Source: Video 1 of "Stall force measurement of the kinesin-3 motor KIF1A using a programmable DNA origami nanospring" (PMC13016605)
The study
The authors use a coil-like DNA origami spring as a fluorescent force gauge for single motor proteins, comparing wild-type KIF1A with mutants linked to KIF1A-associated neurological disorder. Force is worked out from the length of the spring's image.

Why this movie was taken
It is the wild-type example. It is an in vitro assay with purified proteins, not cells. One end of the spring carries an inert KIF5B mutant (G234A), meant to anchor it to a microtubule on the glass; the other carries a wild-type human KIF1A dimer (residues 1–393 with a leucine zipper). The assay buffer contains 1 mM ATP, at 25 °C. The grey signal is Cy3, 124 dyes spread along the spring; the motors carry no stated fluorescent label, and no microtubule label is described. At rest the spring is about 300 nm long and looks like a round, diffraction-limited spot. Single panel, fluorescence microscopy. Standard recording was 33 frames per second at 65 nm per pixel; the video is shown at 10× speed, with no printed clock or scale bar, so the exact interval between frames is uncertain.

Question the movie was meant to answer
How, if at all, do the shape, length, orientation and position of the spring's image change over time?

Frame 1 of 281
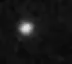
A single DNA origami nanospring is the force gauge here, set up to tether a walking motor to an immobile one. The inert KIF5B G234A at one end is meant to hold a microtubule firmly even in ATP, while the wild-type KIF1A dimer at the other uses ATP hydrolysis to step along the same track. Kinesin-3 motors are known to walk toward the microtubule plus end, so each step should uncoil the spring further and raise the load, until KIF1A stalls or lets go and the coil recoils. In optical traps KIF1A stalls near 3 pN but more often detaches just below that, then rebinds quickly, which was traced to its positively charged K-loop (PMC7844421); another trap study found the fast re-engagement did not depend on that loop (PMC9926277). The movie asks how far it pulls, how long it holds, and how it recovers.

At this moment the spring is at or near its relaxed length: the Cy3 dyes along it merge into one compact, nearly round spot, with no tail that would indicate sustained pulling. KIF1A is therefore exerting little or no resolvable stretch. It could be detached, or bound close to the anchor with the spring still slack; the unlabelled motor and track leave that open, along with the microtubule's direction. One frame also cannot confirm that the anchor holds.

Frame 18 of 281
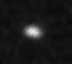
KIF1A has probably engaged the microtubule and begun to take up the spring's slack, with real stretch only starting at the end. For the first half of the interval the coil stays compact and almost stationary, as expected if the motor is detached or has not yet walked far enough to pull. The whole coil then shifts over about seven frames while still round, and in the last frame it becomes elongated along roughly the direction of that shift.

During the round phase the Cy3 spot becomes slightly tighter and its peak rises above the starting level, before falling back as the coil lengthens. A slack coil held at one end blurs as it swings, so tightening probably marks the moment when a second end binds and steadies it beside the track.

A relaxed coil can pivot around its anchored end, so a motor walking away would first swing it into line and only then stretch it. That would explain why the trailing edge moved too, without requiring KIF5B to slip. Anchor slip or thermal swinging and tilting of a slack coil remain possible; continued lengthening along this axis with a fixed rear end would favour active pulling.

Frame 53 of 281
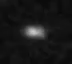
KIF1A has probably pulled the spring out within a few frames and is now holding it at a steady length. The oval reaches its full displacement by about frame 21, and from then on its centre and axis barely move. The long axis of the image is about a third wider than at the start while the short axis is narrower. Allowing for optical blur, the coil is well over one and a half times its slack length. The lower Cy3 peak fits dyes spreading along a longer coil. Only at the end does the front reach a little further as a dimmer shoulder, whose squared edge is a compression effect.

The centre fluctuates about half as much as it did in later slack-like swings would require for a chance tilt, and the rear end stays put, so both ends are probably held and KIF5B is not slipping.

Unloaded KIF1A is known to cover a micrometre or more per second, so something has stopped it. A stall, where the spring's pull matches the motor's force, would give exactly such a ramp and plateau. A blocked track or the microtubule end would look the same, as would a balance of steps and small slips. Image length alone gives no force here, so the load could be light or near stall.

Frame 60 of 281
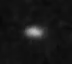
KIF1A made no lasting advance in this interval, and the spring stays held at its plateau length. The dim front shoulder is gone by the very next frame and does not return, so the possible advance in my last note was probably a momentary fluctuation or an image artefact. The coil then varies slightly between rounder and longer. These changes are no larger than frame-to-frame flicker, so they cannot be read as separate pulls and recoils.

The coil keeps its place and axis closely, and its rear end has not moved, consistent with KIF5B still holding at one end and KIF1A at the other. A detached, slack coil should wander and lose this alignment.

A stall against the spring is a good candidate. In a tether assay that also pulls along the microtubule, rat KIF1A motor heads ramped up, stalled for about two seconds on average, then let go (PMC13384492), whereas a trap study saw no KIF1A plateaus longer than 0.2 s (PMC9926277). A blocked track would give the same steady length, and the uncertain frame interval prevents a direct comparison of times.

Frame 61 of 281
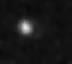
KIF1A has probably let go of the microtubule, so the spring has recoiled. Between one frame and the next the oval becomes a nearly round spot about one spot-width away, centred close to the former rear end but off the old axis. The Cy3 peak brightens, as expected when the same dyes gather into a shorter coil, and bleaching cannot explain that. The jump far exceeds the earlier flicker.

Moving toward the rear fits release at the leading, presumably KIF1A, end; loss of the KIF5B anchor should have drawn the coil forward instead. The sideways component and overshoot past the old rear suggest a slack coil swinging freely about its tether. An abrupt shift of the whole field or a brief re-anchoring cannot be excluded from one frame.

The size of the recoil shows that the long-lived oval was held at both ends under tension. That hold lasted about 43 frames without any trend toward greater length, so KIF1A let go from a steady plateau. Renewed alignment and stretching from here would indicate rebinding.

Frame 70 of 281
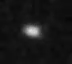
KIF1A has probably rebound the microtubule after a short detachment and is starting to take up the spring's slack again. For most of the interval the coil stays compact and nearly round, shifting back and forth by a fraction of its width, as expected of a slack coil jostled by thermal motion about its KIF5B tether. Its persistence over several frames makes the recoil in my last note a real relaxed state rather than a one-frame glitch.

In the last few frames the coil moves back toward the side it recoiled from, first trailing a faint tail, then becoming a short oval with a lower, broader Cy3 peak. Displacement followed by lengthening repeats the earlier engagement, consistent with the motor swinging the coil into line before loading it. Its return to the same area argues that the anchor never left. The K-loop may have aided this quick recapture, but the extension is still small, so a chance tilt remains possible unless the oval persists.

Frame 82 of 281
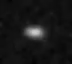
KIF1A has probably stayed rebound and pulled the spring back to the same length as before. The coil takes up more length and shifts forward within the first couple of frames, then holds an oval with a nearly constant position and axis. Its Cy3 peak stays below the level at the start, as expected if the dyes remain spread over a longer coil. That persistence makes the chance tilt I allowed for in my last note unlikely.

The coil's centre, length and rear edge are indistinguishable from those of the first hold, which suggests that KIF5B is still anchored in the same place. Stopping twice at one extension means that something reproducible ends the advance. The motor could be stalling where the spring's pull matches its force, or meeting a fixed obstacle or the microtubule end. A weakly bound motor is less likely: in other assays the ADP-bound form diffuses along the microtubule, and it should have been drawn back by the stretched spring. Steps and slips too small to resolve could still be taking place within the plateau.

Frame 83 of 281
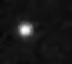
KIF1A has probably let go a second time, and the spring has recoiled toward its KIF5B anchor. Within one frame the oval becomes a nearly round, compact spot centred near the former rear end and slightly off the old axis. The Cy3 peak brightens sharply as the same dyes gather into a shorter coil.

This repeats the earlier release: lengthening is followed by an abrupt collapse toward the rear, as expected if the motor end detaches while the anchor holds. It also supports the reading that the preceding oval was held at both ends. A motor merely diffusing in a weakly bound state would more likely have slid back gradually, though a fast slide within one frame cannot be excluded. The second hold lasted only about a dozen frames, shorter than the first, yet started from the same plateau. Hold time therefore varied at what was probably a similar load, though two releases are too few to define its typical hold, and whether that load was near stall cannot be read from the image.

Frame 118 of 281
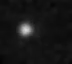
KIF1A has probably not regained a productive grip since the second release, so the spring stays slack on its KIF5B anchor. The coil remains compact and wanders by only a fraction of its width. It looks briefly oval twice early on, but the two long axes differ and neither lengthening persists. A motor pulling along one microtubule should stretch the coil repeatedly along the same line, so thermal swinging and tilting explain these shapes better.

The small range of movement suggests that KIF5B still holds. The Cy3 peak is lower than just after the recoil although the coil is again round, so this dimming does not indicate stretch; motion blur, defocus or bleaching could cause it.

This slack period already outlasts the previous one, about 35 frames against roughly nine, so rapid recapture is not guaranteed even with the K-loop. KIF1A may also have rebound near the anchor without pulling, or made contacts too brief to see here.

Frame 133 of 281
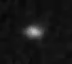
KIF1A has probably rebound the microtubule, ending the long slack period and reloading the spring in two stages. The coil first stays round but becomes tighter, so its Cy3 peak recovers. This is the same steadying seen before the first engagement, and probably again marks the second end binding beside the track. The peak therefore depends on how much the coil swings during an exposure; it does not rule out slow bleaching underneath.

Within about two frames the coil then shifts by roughly two thirds of its width and becomes an oval along nearly the same direction, with a lower peak. It pauses for about seven frames at this position, which is short of the earlier plateaus in both length and displacement, and moves further forward in the last frame.

The jump is abrupt, so the motor end may have been caught partway along the track during a thermal swing rather than walking there step by step, though a fast run is not excluded. The intermediate pause argues that the advance can stop before its usual end, perhaps at a brief obstacle or in a weakly bound state.

The rear edge returns to the place it held in the earlier ovals, as expected if a slack coil pivots into line on a fixed KIF5B.

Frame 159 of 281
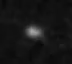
KIF1A has probably kept its hold on the microtubule throughout, keeping the spring stretched to the same plateau as in the first two holds. The pause short of that plateau is over by the start of the interval. From then on the oval stays in nearly the same place and along much the same axis, with no trend in length. Small changes are close to frame-to-frame flicker and cannot be read as a run followed by a slip.

The Cy3 peak is lower than in the earlier holds although the coil is no longer. The total Cy3 light has also fallen by about a tenth since then, so slow bleaching is the likely cause rather than extra stretch.

This hold has now lasted about 34 frames, well beyond the second and approaching the first, so hold times vary widely while the extension does not. A stall set by the spring's pull would explain the recurrence, but so would an unseen obstacle or the microtubule end, or small advances and slips in balance.

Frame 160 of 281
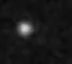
KIF1A has probably let go a third time, and the spring has recoiled toward its KIF5B anchor. Within one frame the oval becomes a compact, nearly round spot with a much brighter Cy3 peak, as expected when the same dyes gather into a shorter coil. The peak does not quite regain the levels after the earlier recoils, which fits slow bleaching alongside the change in length.

The coil shifts by nearly a full spot width, back along the oval's axis with the same small sideways lean as the earlier recoils, and its centre lands near the former rear end. Loss of the anchor should have drawn it forward instead, so KIF5B has probably not slipped. The coil's edge overshoots the old rear, which fits a slack spring pivoting past its tether, though one frame cannot exclude a brief re-anchoring.

Nothing shows extra stretch just before release, so KIF1A probably detached stochastically from its plateau, rather than after a new climb in force.

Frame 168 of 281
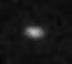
KIF1A has probably rebound the microtubule after only a handful of frames and pulled the spring back out. The coil first stays compact and round, jostling as a slack spring on its KIF5B tether would. A second, dimmer spot lies beside it for a single frame with haze in the frame before, probably a free molecule drifting past, so the brightness there says nothing about the spring. The coil then tightens and moves progressively back the way it recoiled. Its front advances faster than its rear, so it becomes an oval, and the Cy3 peak drops as the dyes spread.

This advance takes about five frames and keeps one direction, unlike the abrupt third engagement. It therefore fits processive stepping better than capture partway along the track during a thermal swing. The uncertain frame interval prevents a reliable speed estimate. The rear's smaller forward shift fits the coil pivoting into line before stretching, with KIF5B still holding.

This slack period resembles the first and is far shorter than the second, so rebinding times vary widely. By the last frame the coil has already reached the position and length of the earlier plateaus.

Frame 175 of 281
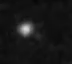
KIF1A has probably let go a fourth time, after a shorter hold than the first three, and the spring has recoiled onto its KIF5B anchor. The coil first stays an oval in nearly the same place, at the same length as in the earlier plateaus, with changes no larger than flicker. Then, within one frame, it becomes a compact, nearly round spot centred near the former rear end and slightly off the axis, and its Cy3 peak brightens sharply as the dyes gather.

The rearward collapse again points to release at the motor end, with the anchor holding. This grip lasted only about eight frames, against roughly 43, 13 and 35 earlier, without visible extra stretch before release. Such a spread at the same extension, and so probably the same load, fits chance detachment better than a fixed breaking force, though four holds are few. The recurring plateau could reflect a stall, a stepping–slipping balance or a blocked track.

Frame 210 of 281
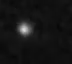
KIF1A has probably made one short, fully loaded engagement late in this interval, after a slack period of about 30 frames, and is detached again at the end. For most of the interval the coil stays compact on its KIF5B anchor, swinging by a fraction of its width. Twice it moves toward the line of the earlier ovals for two or three frames while staying round, tight and bright, then drops back. These may be brief contacts of KIF1A with the track, released before any tension built, or just wide thermal swings.

At frames 204–206 the coil shifts forward over about three frames and lengthens along the usual axis, and its Cy3 peak falls as the dyes spread. It holds an oval for about three frames, nearly as long and nearly as far out as in the earlier plateaus. It then collapses back within one frame, with slight residual widening, and is round in the last frame. Its rear lay near its usual place, so the anchor probably held.

This is the shortest loaded hold so far, which extends the spread of hold times toward chance release soon after the spring is stretched. It also shows that a long gap did not mean the motor had failed.

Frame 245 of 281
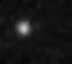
KIF1A has probably made one aborted attempt to load the spring in this interval, and otherwise the coil stays slack on its KIF5B anchor. The spring is compact in most frames. Its slight elongations point along different axes and do not persist, which fits tilting better than a motor pulling along one track.

Midway, at frames 226–228, the coil does something different: it tightens and brightens, moves forward step by step along the usual direction to about half the usual displacement, and starts to lengthen with a lower Cy3 peak. In the next frame it is back, round and brighter. This is the same sequence as the full engagements, cut off early, so KIF1A probably bound, walked a short way and let go before reaching the plateau. A single-frame forward shift a few frames later stays bright and round and could be a thermal swing.

An early release at part of the usual extension shows that detachment does not require the plateau load. The return suggests that the anchor held. The spring ends dimmer but round, so the dimming does not show stretch; slow loss of Cy3 light is part of it.

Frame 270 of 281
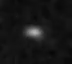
KIF1A has probably rebound the microtubule and is drawing the spring back under tension, about 35 frames after the aborted attempt and some 55 after the last full hold. The coil stays compact and only jostles at first. It then tightens and brightens, shifts steadily in one direction while still round, and becomes an oval along roughly that direction, with a lower Cy3 peak as the dyes spread.

The advance is spread over about ten frames and is not even. The coil pauses for about four frames roughly two thirds of the way out, only partly lengthened, then moves on to near the usual plateau position at the end. That resembles the paused third engagement and fits stepping along the track better than sudden capture during a thermal swing, although the sampling cannot show individual steps. A brief obstacle or a weakly bound state could cause the pause.

The front advances more than the rear, but the rear also moves by about half a spot width. A slack coil pivoting into line on fixed KIF5B would do this, and the rear ends close to its place in the earlier holds, so an anchor slip is unlikely.

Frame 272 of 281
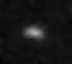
KIF1A has probably kept the grip it regained, holding the spring near the usual plateau with no clear further advance over these two frames. The coil stays an oval centred in nearly the same place. It looks slightly more compact in the middle frame and slightly longer and more diffuse in the last, but that rise and fall is no larger than earlier flicker, so it cannot be read as a slip followed by a step.

The Cy3 peak changes little and the coil has not recoiled, so the dyes remain spread over an extended spring. The oval's persistence strengthens the case for rebinding over a chance tilt. The small outward reach in the last frame would suggest KIF1A is still walking only if it lasts.

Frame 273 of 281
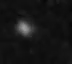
KIF1A has probably let go again, ending its sixth loaded hold, and the spring has recoiled toward its KIF5B anchor. Within one frame the oval becomes a much more compact spot, displaced by about a full spot width, with its centre beside the former rear end and off the old axis. The collapse toward the rear again points to release at the motor end, and it argues against a lasting forward slip of the anchor during this engagement.

Unlike most earlier recoils, the Cy3 peak does not brighten and is slightly lower. The coil may have been still moving during the exposure, or have tilted out of focus; its slight elongation along a different axis fits a slack coil swinging, though a single frame cannot show this.

The small outward reach in my last note did not last, so it gives no evidence of continued walking. This hold kept the spring oval for about eight frames, and only the last three were near the usual plateau, so KIF1A let go soon after reaching it.

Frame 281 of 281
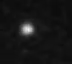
KIF1A has probably stayed detached since its last release, leaving the spring relaxed on its KIF5B anchor. The coil quickly loses its slight elongation and stays compact and nearly round, wandering by about a quarter of its width or less. In the last frame it shifts slightly forward and becomes tighter and brighter. That is how earlier engagements began, but one frame cannot separate a new contact from a thermal swing. The Cy3 peak recovers with one brief dip, so bleaching did not cause the dimness at release; blur from a still-moving or tilted coil fits better. Slow bleaching is real over the whole movie, though, with about a fifth of the Cy3 light lost.

Across the movie, the spring went through six full cycles of stretch and recoil and one aborted one. Each full stretch ended close to the same extension, with the rear in the same place, which supports a fixed anchor. Wild-type KIF1A probably gripped for very different times, let go in a single frame and rebound after unequal gaps. That fits a repeatedly detaching and rebinding motor that stalls against the spring, or one that meets the same obstacle each time; the unlabelled motor and track leave that open, and stretch by eye gives no force value.

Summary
Inert KIF5B G234A is meant to anchor one end of the nanospring to a microtubule while wild-type KIF1A walks from the other, stretching the coil until it lets go. Motor and track are unlabelled, so these states are inferred from the Cy3 image, and times are frame numbers because the interval is uncertain.

KIF1A probably went through six full cycles of loading and release, and one aborted one. The spring started compact, became an oval at frame 18 and held until it recoiled at 61. Further holds ran over about frames 70–82, 125–159, 167–174, 206–208 and 265–272, each ending in a one-frame recoil. At frames 226–228 the coil moved about halfway out, began to lengthen and fell back. Two holds, the third and sixth, paused short of the usual extension before completing it. The rear of the stretched coil lay in nearly the same place in every hold, which supports a fixed anchor. The spring was slack from 273 to 281. About a fifth of the Cy3 light was lost over the movie, so falling peaks partly reflect bleaching.

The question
The image alternates between two states. In one it is compact and nearly round, and wanders by a fraction of its width (frames 1, 118, 281). In the other it is displaced by about one spot width, elongated along a recurring axis and dimmer at its peak (frames 53, 82, 145). In the stretched state the long axis of the image is about a third wider and the short axis slightly narrower. Allowing for blur, the coil is roughly 1.6–1.8 times its slack image length. Entry takes two to about ten frames, usually starting with a tighter, brighter round spot moving forward, probably as the second end binds. Return takes a single frame (60–61, 82–83, 159–160, 174–175, 208–209, 272–273). Slack elongations vary in axis and do not last.

The movie answers clearly that shape, length, orientation and position change together, repeatedly and reversibly. It does not give force, because the length is close to the diffraction limit and uncalibrated here. Motor attachment and release remain inferences.

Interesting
1. The holds stop at nearly the same extension, in the same direction. A stall set by the spring's pull is a natural reading, and a tether assay that also pulls along the microtubule found KIF1A stalls of about two seconds (PMC13384492), whereas a trap study saw no plateaus longer than 0.2 s (PMC9926277). A blocked or ended track, or balanced steps and slips, would look the same. I am confident of the recurrence, but not of its cause. Labelling the microtubule and varying spring stiffness would separate these: a force limit should shift the stretch with stiffness, a fixed obstacle should not.

2. Slack gaps range from about 7 to 55 frames, the longest broken by the aborted attempt. Even the shortest lasts about 0.2 s if each frame is one raw exposure, far slower than the 2 ms re-engagement seen in a trap (PMC9926277), so these are probably recoveries from full detachment; faster rebinding would be hidden within the plateaus. Whether the K-loop helps is disputed (PMC7844421, PMC9926277). Pooling gaps across many springs, with K-loop mutants and varied salt, would test this.

3. Holds range from about 3 to 43 frames at nearly the same extension, with no extra stretch before release, and one engagement ended halfway out. This suggests stochastic detachment rather than a fixed breaking force; confidence is moderate with seven events. Hold-time distributions at different ATP concentrations and stiffnesses, with a fluorescent KIF1A to confirm which end releases, would test it.

